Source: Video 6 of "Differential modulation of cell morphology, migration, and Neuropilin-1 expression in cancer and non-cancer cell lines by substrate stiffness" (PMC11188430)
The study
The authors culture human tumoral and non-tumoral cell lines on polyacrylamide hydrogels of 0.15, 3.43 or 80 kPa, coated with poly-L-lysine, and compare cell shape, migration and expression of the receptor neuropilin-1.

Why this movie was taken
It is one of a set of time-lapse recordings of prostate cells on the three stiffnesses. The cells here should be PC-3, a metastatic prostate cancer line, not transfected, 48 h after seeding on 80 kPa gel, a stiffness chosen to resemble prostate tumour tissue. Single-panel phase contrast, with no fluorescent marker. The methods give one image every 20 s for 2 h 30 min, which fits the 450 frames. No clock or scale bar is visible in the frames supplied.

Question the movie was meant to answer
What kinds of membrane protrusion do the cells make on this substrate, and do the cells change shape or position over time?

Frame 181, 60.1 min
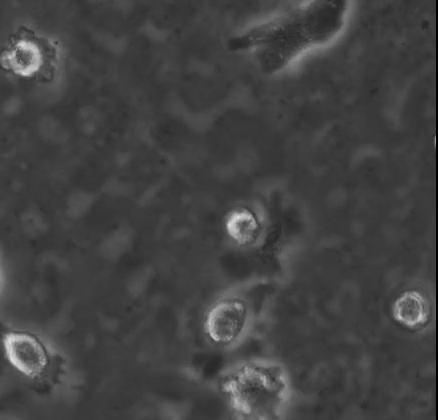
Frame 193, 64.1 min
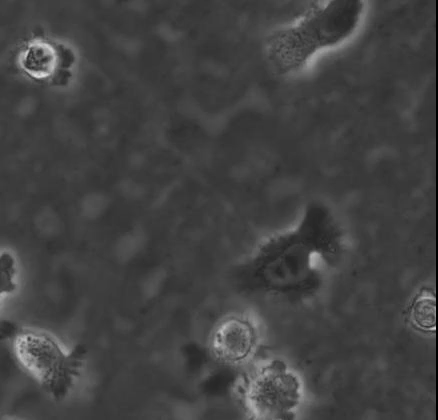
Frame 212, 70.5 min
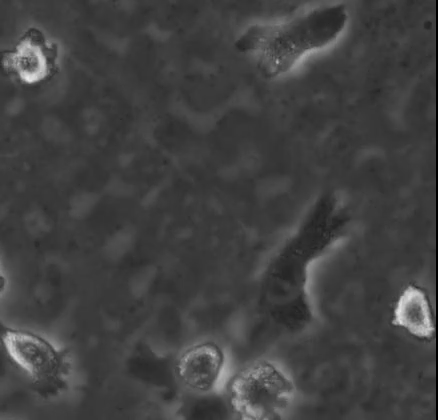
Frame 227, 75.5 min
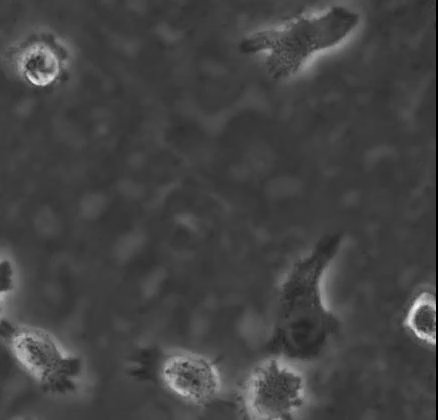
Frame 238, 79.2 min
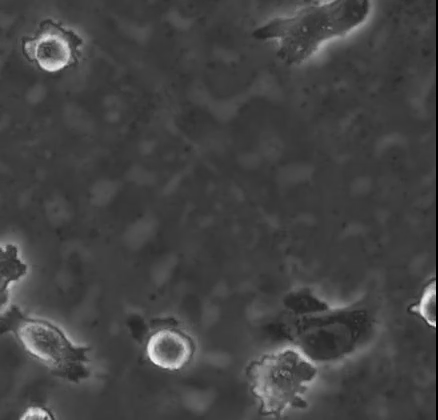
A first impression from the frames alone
A faint straight line stays on the gel where the long bridge had been. Seen in frames: after the bridge collapses at 55.5-55.8 min, a very faint, straight diagonal line lies on the emptied gel near the former bridge axis. It is easiest to see around 59.8, 72.8-75.5 and 85.5 min, and segments can still be made out in later panels. The notes do not mention it. Established knowledge: migrating cells can leave retraction fibres, migrasomes or adhesion residue. Inference: the cell may have left a membrane or matrix track, or its long pull may have creased the gel or the poly-L-lysine layer. A lasting mark could guide later cells, although none is seen to follow it here. Contrast is close to the limit and the line may predate the cell.

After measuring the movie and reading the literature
Thin trace remains after a cell recoils
In one film, after one stretched prostate cancer cell snapped back, one short, hair-thin dark line that was probably not there before stayed fixed on the gel to the end, most likely a thread or residue the cell left behind.

What cannot be tested comes first. The first reader saw a faint line along the whole former bridge of a PC-3 cell that snapped back between frames 167 and 168. Over the upper-left two thirds the cell or its halo hid the gel in every early frame, so whether a line predates the cell there is unknown. Some bright pieces that the eye joins into the line were already on the gel in the first frames. With no label, the material cannot be identified.

At the lower-right end the gel was bare at the start. After locking the drifting frames to the gel's texture, one thin dark line about 48 px long (roughly 20 um) is found after the cell left but not in frames 1-8 or 9-20. Its response of -3.1 grey levels exceeds all 600 random positions tested the same way (minimum -1.97), and it hardly fades over about 80 minutes. That is one line, one cell, one event.

One measurement cuts against this. Nearby texture is displaced by up to about 2 px between early and late frames, and a 2.5 px shift in a similar direction could by itself give about -3.2. Re-aligning the neighbourhood with the line masked required only 0.35-0.7 px and left -2.2 to -2.9. One quarter of the segment then keeps a clear narrow dip against frames 1-8; elsewhere it is about one grey level. I therefore call the line probable, with about a one-in-six chance of artefact.

If real, a retraction fibre or adhesive residue is likeliest. The line is nearly collinear with the bridge, and such residues are well known: fibroblasts leave tubules, stable for days, that cancer cells follow (PMC10431708), and footprints can steer later movement (PMC8257581). No consistent lasting displacement of the gel is seen, though patches beside the bridge were unusable and a fine crease is not excluded. The recoiled cell lay over the same strip until about frame 185, so bridge and re-spread cell cannot be told apart as the source. No cell is seen to use the line.

No line was seen at four vacated sites in SV7 and SV10, where compression would probably hide one. The paper illustrates this recoil in Fig. 3A but, in the passages and figures I opened, does not mention residue. This is at best one faint new example of a familiar behaviour.

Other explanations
1. Misregistration or focus artefact, about 17%. For: nearby patches differ by up to about 2 px early to late, in the direction that can create such a line. Against: masked local re-registration needs 0.7 px or less, and a narrow dip remains against two early windows. Focus difference not fully excluded.
2. Crease or plastic deformation of gel or coating, about 10%. Across the recoil the well-matched patches (correlation 0.95 or more) moved about 1 px or less in inconsistent directions, and from 196-240 to 411-450 all patches moved about 0.5 px or less; patches beside the bridge are halo-contaminated (1.9-4 px, correlation 0.68-0.83) and unusable, so a fine crease stays possible.
3. Debris or serum material, about 8%. Granules are common on these gels, but a straight line near the cell axis is not expected.
4. Pre-existing gel mark, about 5% for the lower-right segment (not found in 1-8 or 9-20). For the upper-left part this is untestable, and some bright pieces of the visible line do pre-exist.

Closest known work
Nearest: PMC10431708 (opened, passages): fibroblasts leave membranous tubules from retraction fibres, stable for days, on which MDA-MB-231 cancer cells adhere and migrate. Same: fixed residue behind a migrating cell. Differs: fibroblasts, fluorescence, glass, branched networks. Left as new: at most one unlabelled example behind a PC-3 cell on a stiff poly-L-lysine gel.
PMC5674152 (opened, passages): retraction fibres and migrasomes of NRK cells held by integrin-matrix pairing; few migrasomes on uncoated glass.
PMC8257581 (opened, passages): cells leave long-lived footprints that steer later paths; micropatterns, behavioural evidence.
PMC9817827 (opened, keyword search): no mention of PC-3 or prostate. PMC11081009 (not opened, abstract): retraction fibres left behind trailing edges or retracted protrusions.

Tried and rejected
Local least-squares registration from zero shift and single-patch matching with a 30 px limit failed in early frames. A line response measured before the axis was fitted was superseded by an equally maximised null. Subtracting early from late frames for the upper-left portion is uninformative because the cell covered it. Late-minus-early maps of SV7 and SV10 are dominated by cell loss and compression blocks.

